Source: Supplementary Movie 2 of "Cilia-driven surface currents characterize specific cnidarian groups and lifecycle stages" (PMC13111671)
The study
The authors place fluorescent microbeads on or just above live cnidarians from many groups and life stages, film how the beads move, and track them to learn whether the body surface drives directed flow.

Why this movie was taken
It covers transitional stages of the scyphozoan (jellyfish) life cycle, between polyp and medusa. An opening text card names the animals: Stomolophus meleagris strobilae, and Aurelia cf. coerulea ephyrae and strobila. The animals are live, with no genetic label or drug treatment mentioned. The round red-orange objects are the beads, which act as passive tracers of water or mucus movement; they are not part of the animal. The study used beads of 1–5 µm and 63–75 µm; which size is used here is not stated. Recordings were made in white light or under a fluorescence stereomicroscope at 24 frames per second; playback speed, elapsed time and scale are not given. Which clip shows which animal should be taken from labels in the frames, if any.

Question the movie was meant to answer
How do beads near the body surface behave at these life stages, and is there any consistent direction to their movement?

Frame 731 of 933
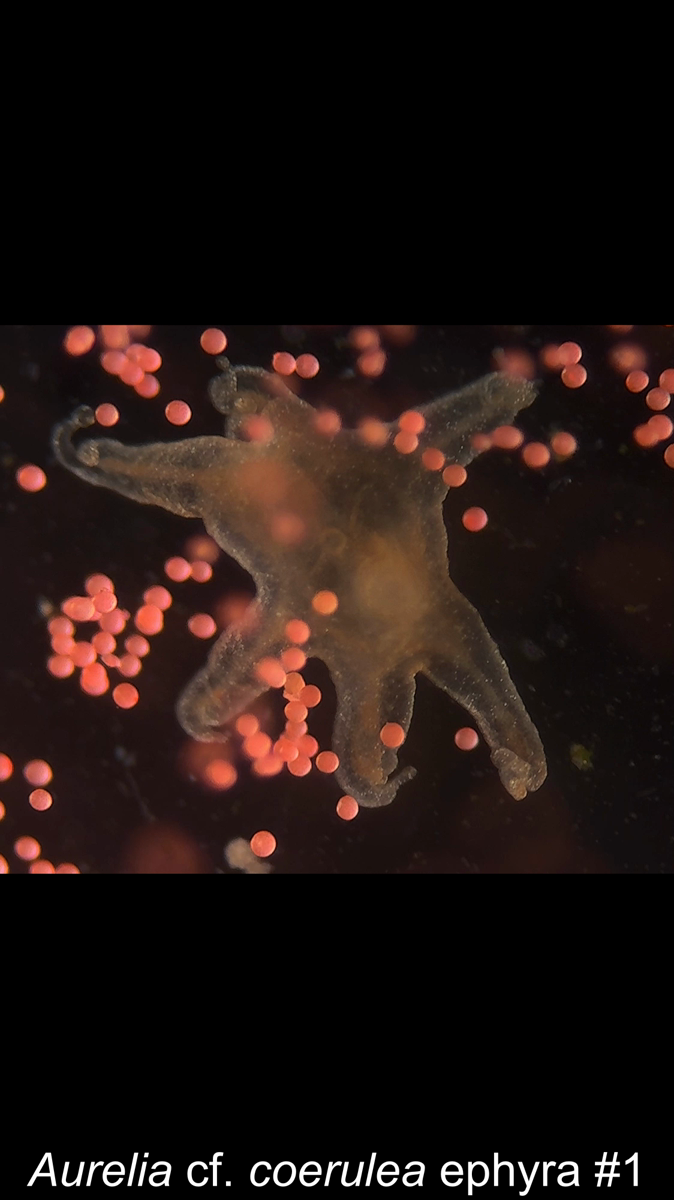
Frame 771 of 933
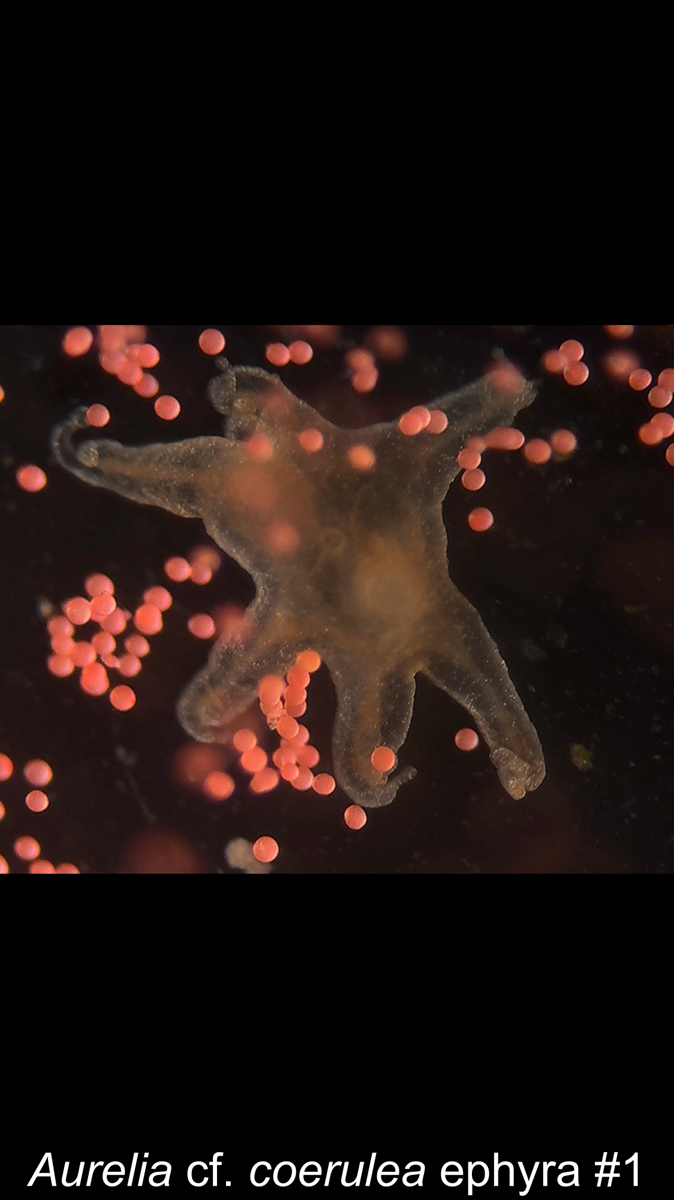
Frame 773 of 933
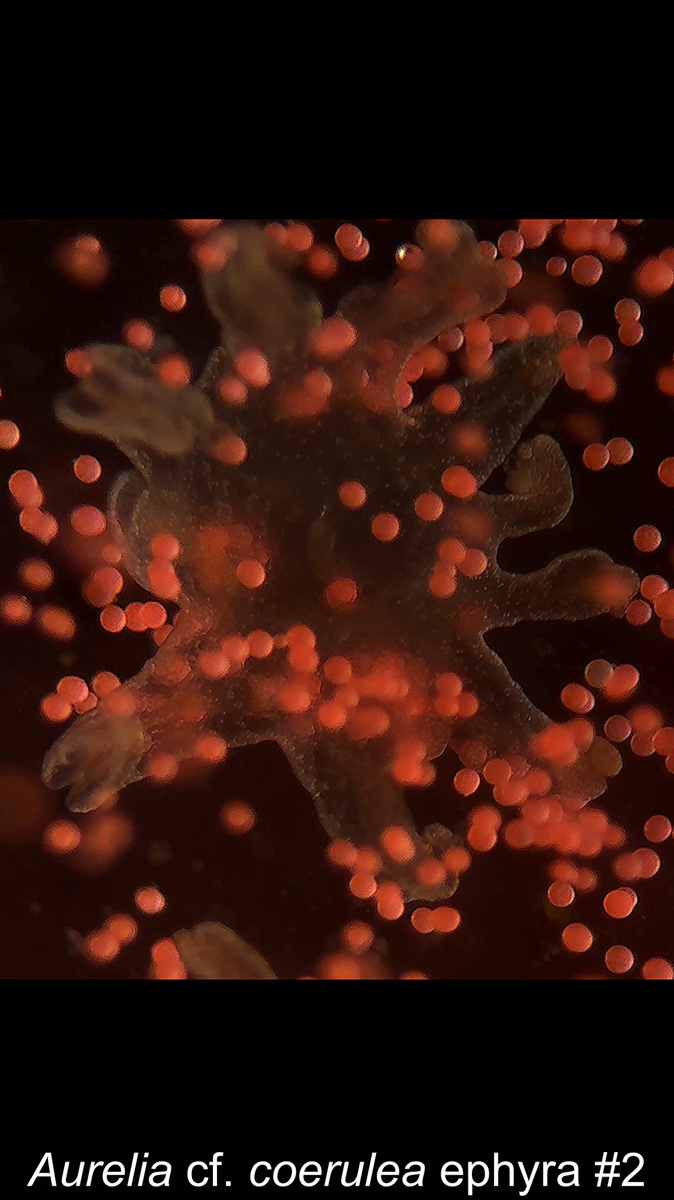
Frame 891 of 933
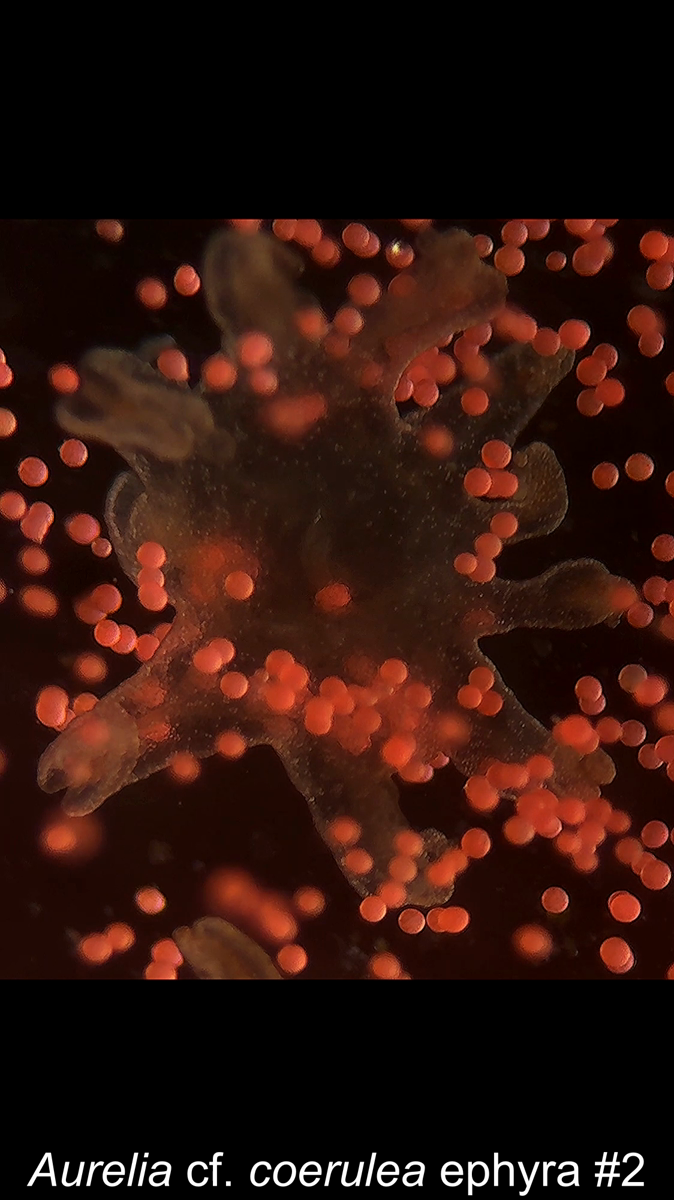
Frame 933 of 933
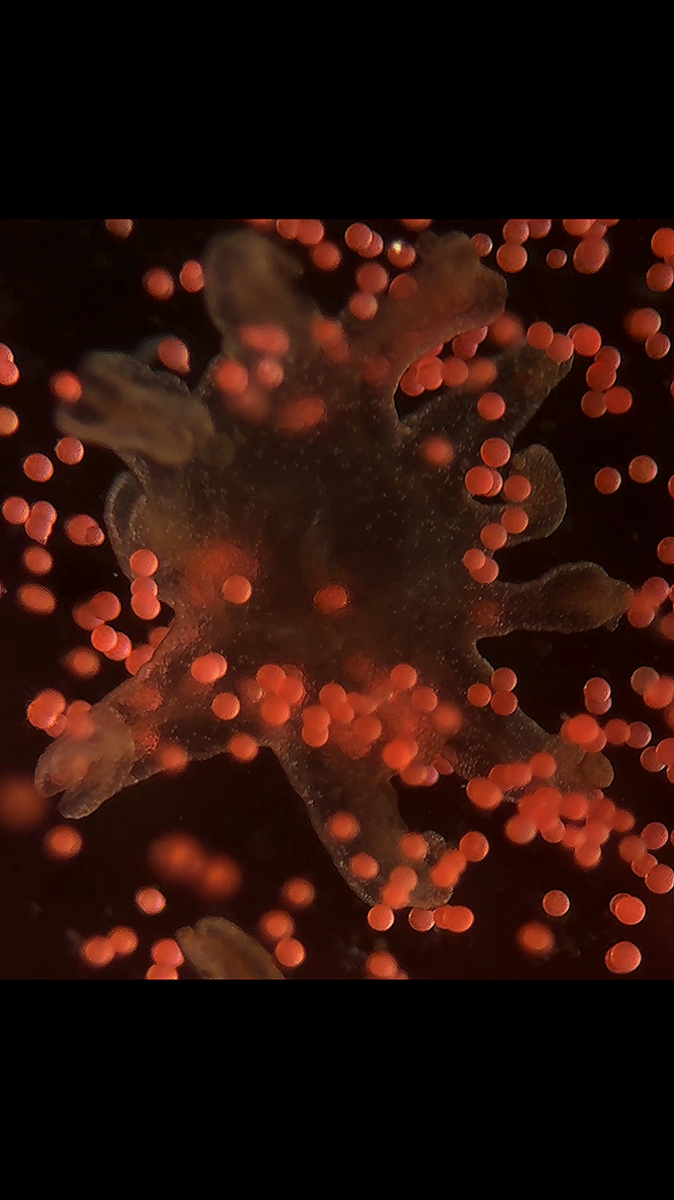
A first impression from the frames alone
Beads on two sides of an inter-arm gap move in opposite senses, hinting at a small recirculating eddy. One bead at the edge of an arm slides about one diameter or slightly more toward the arm base and notch. A bead in the open gap moves roughly three diameters the other way, up toward that arm's edge, sharpening and slowing as it comes. The arms hold still. My notes read the approaching bead as background drift or replacement inflow, but opposite motion so close together is shear, as in a vortex. Known physics: a ciliated edge facing a confined gap can recirculate water. A gap eddy could hold particles near the arms rather than clear them. Only two beads show it, and they may lie at different depths. Displacements are eye estimates from the contact sheets.

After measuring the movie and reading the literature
Opposed bead motions, but no eddy shown
Two beads in the gap between two arms of a young jellyfish do move in opposite directions, but all seven clearly drifting beads in that gap head the same way and none turns back, so the movie gives no evidence of a trapped eddy.

Three tests that the explanation needs could not be run: bead height was not measured, there is no dish without an animal, and no clip has arrested cilia. What follows is therefore a reading of a top view of one gap in one ephyra.

The opposed motion is real. The edge bead travels 33 px toward the notch, 39 px relative to the tissue, about one and a half diameters, mostly after frame 830. The gap bead travels 88 px up-left and slows as it nears the arm; they pass within 42 px. A resting bead jitters by 0.2 px. The reported sharpening is not supported: the gap bead's edge width does not change.

An eddy is not supported. All 7 gap tracks faster than 8 px/s share a heading within 16 degrees, and the gap bead is one of them. All 9 strongly blurred tracks above 4 px/s anywhere in the field head the same general way, two of them over the upper disc. No track turns back, and a sharp bead in the gap is still. The edge bead is in better focus than the gap bead (about 6 against 8.5 px). The simplest account is one-way drift of suspended beads, plus one bead at the margin doing something else.

Several results weaken the height part of this account. Nine of 19 strongly blurred tracks are slow and do not follow the drift. Over the whole field speed does not rise with blur; it does so only among gap tracks. One drifting bead is veiled by the raised arm tip, so it passes beneath tissue and its blur is not height. By the last frame both beads lie in front of the same margin and may be at similar height. I therefore put this explanation at about 70%.

The edge bead's inward glide is unexplained. In contrast, 29 of 30 sharper moving tracks on the disc run outward (27 of 28 to 33 of 34 with other centres), in keeping with the outward currents the paper draws. A margin current, rolling or release could each move it.

In ephyra #1, 27 of 27 moving lower tracks go down the image, 11 of 11 around its gap; this is one animal and drift could contribute. Supplementary Movie 1 showed no ephyra.

The source paper mentions no inter-arm eddy. Cilia-made vortices are known from corals, with an arrested-cilia control (PMC7200650). The idea is physically reasonable, but this movie adds one bead's glide, not evidence of recirculation.

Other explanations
(1) In-plane eddy in the gap (about 7%). For: E goes right along the top, some bottom-arm beads go outward, G and the stream go left, a clockwise outline; E and G may end at similar height. Against: 0 tracks turn back; 7 of 7 drifting gap tracks go one way; floor beads are still; the same heading occurs far from the gap. (2) Vertical roll, margin flow below and return flow above (about 10%). For: E is sharper than G and opposed. Against: the drift has the same heading over the disc. Needs a side view. (3) Diverging flow along the margin at one height, without a closed cell (about 10%). For: at the end E and G separate along the same margin. Against: G's heading is that of the general drift. (4) The drift itself is made by the animal rather than by the dish: not separable here. (5) Noise or mis-tracking: excluded for these two beads (33 and 88 px against 0.2 px; seen by eye). E rolling as the tissue shifts is a possible cause of E's glide under the best explanation, but the shift is only about 9 px.

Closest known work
Nearest opened: PMC7200650, cilia-made vortices 200-500 µm across on the coral Porites lutea, absent when cilia are suppressed, by particle velocimetry. Same: cilia making recirculating water at a cnidarian surface. Differs: coral polyps, side view, arrested-cilia control. Source PMC13111671 (opened): outward ephyra currents, no gap flow. Not opened, abstracts only: PMC13319206 (ciliary flow in black corals), PMC12190127 (Aurelia coerulea ephyra feeding). Four searches found no inter-arm eddy in a resting ephyra. What is left as new: nothing established; only one unexplained glide of one bead.

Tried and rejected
Hill-climbing tracks of large blurs and right-arm beads swapped identities; automated linking replaced them. Phase correlation of the inner arm edge locked onto the bead and that of the central region jumped once; notch tissue was used. No vorticity map: too few beads of matched height in the gap. My first account said drifting beads pass over the left arm; close-ups show one is veiled by the raised arm tip, so it passes beneath, and blur there is not height. My first account also stated that blur and speed rise together without saying this fails over the whole field. Mean direction of gap movers above 5 px/s has vector strength only 0.60 because beads on the animal are included; the headline count uses a cut of 8 px/s, chosen after seeing the data.

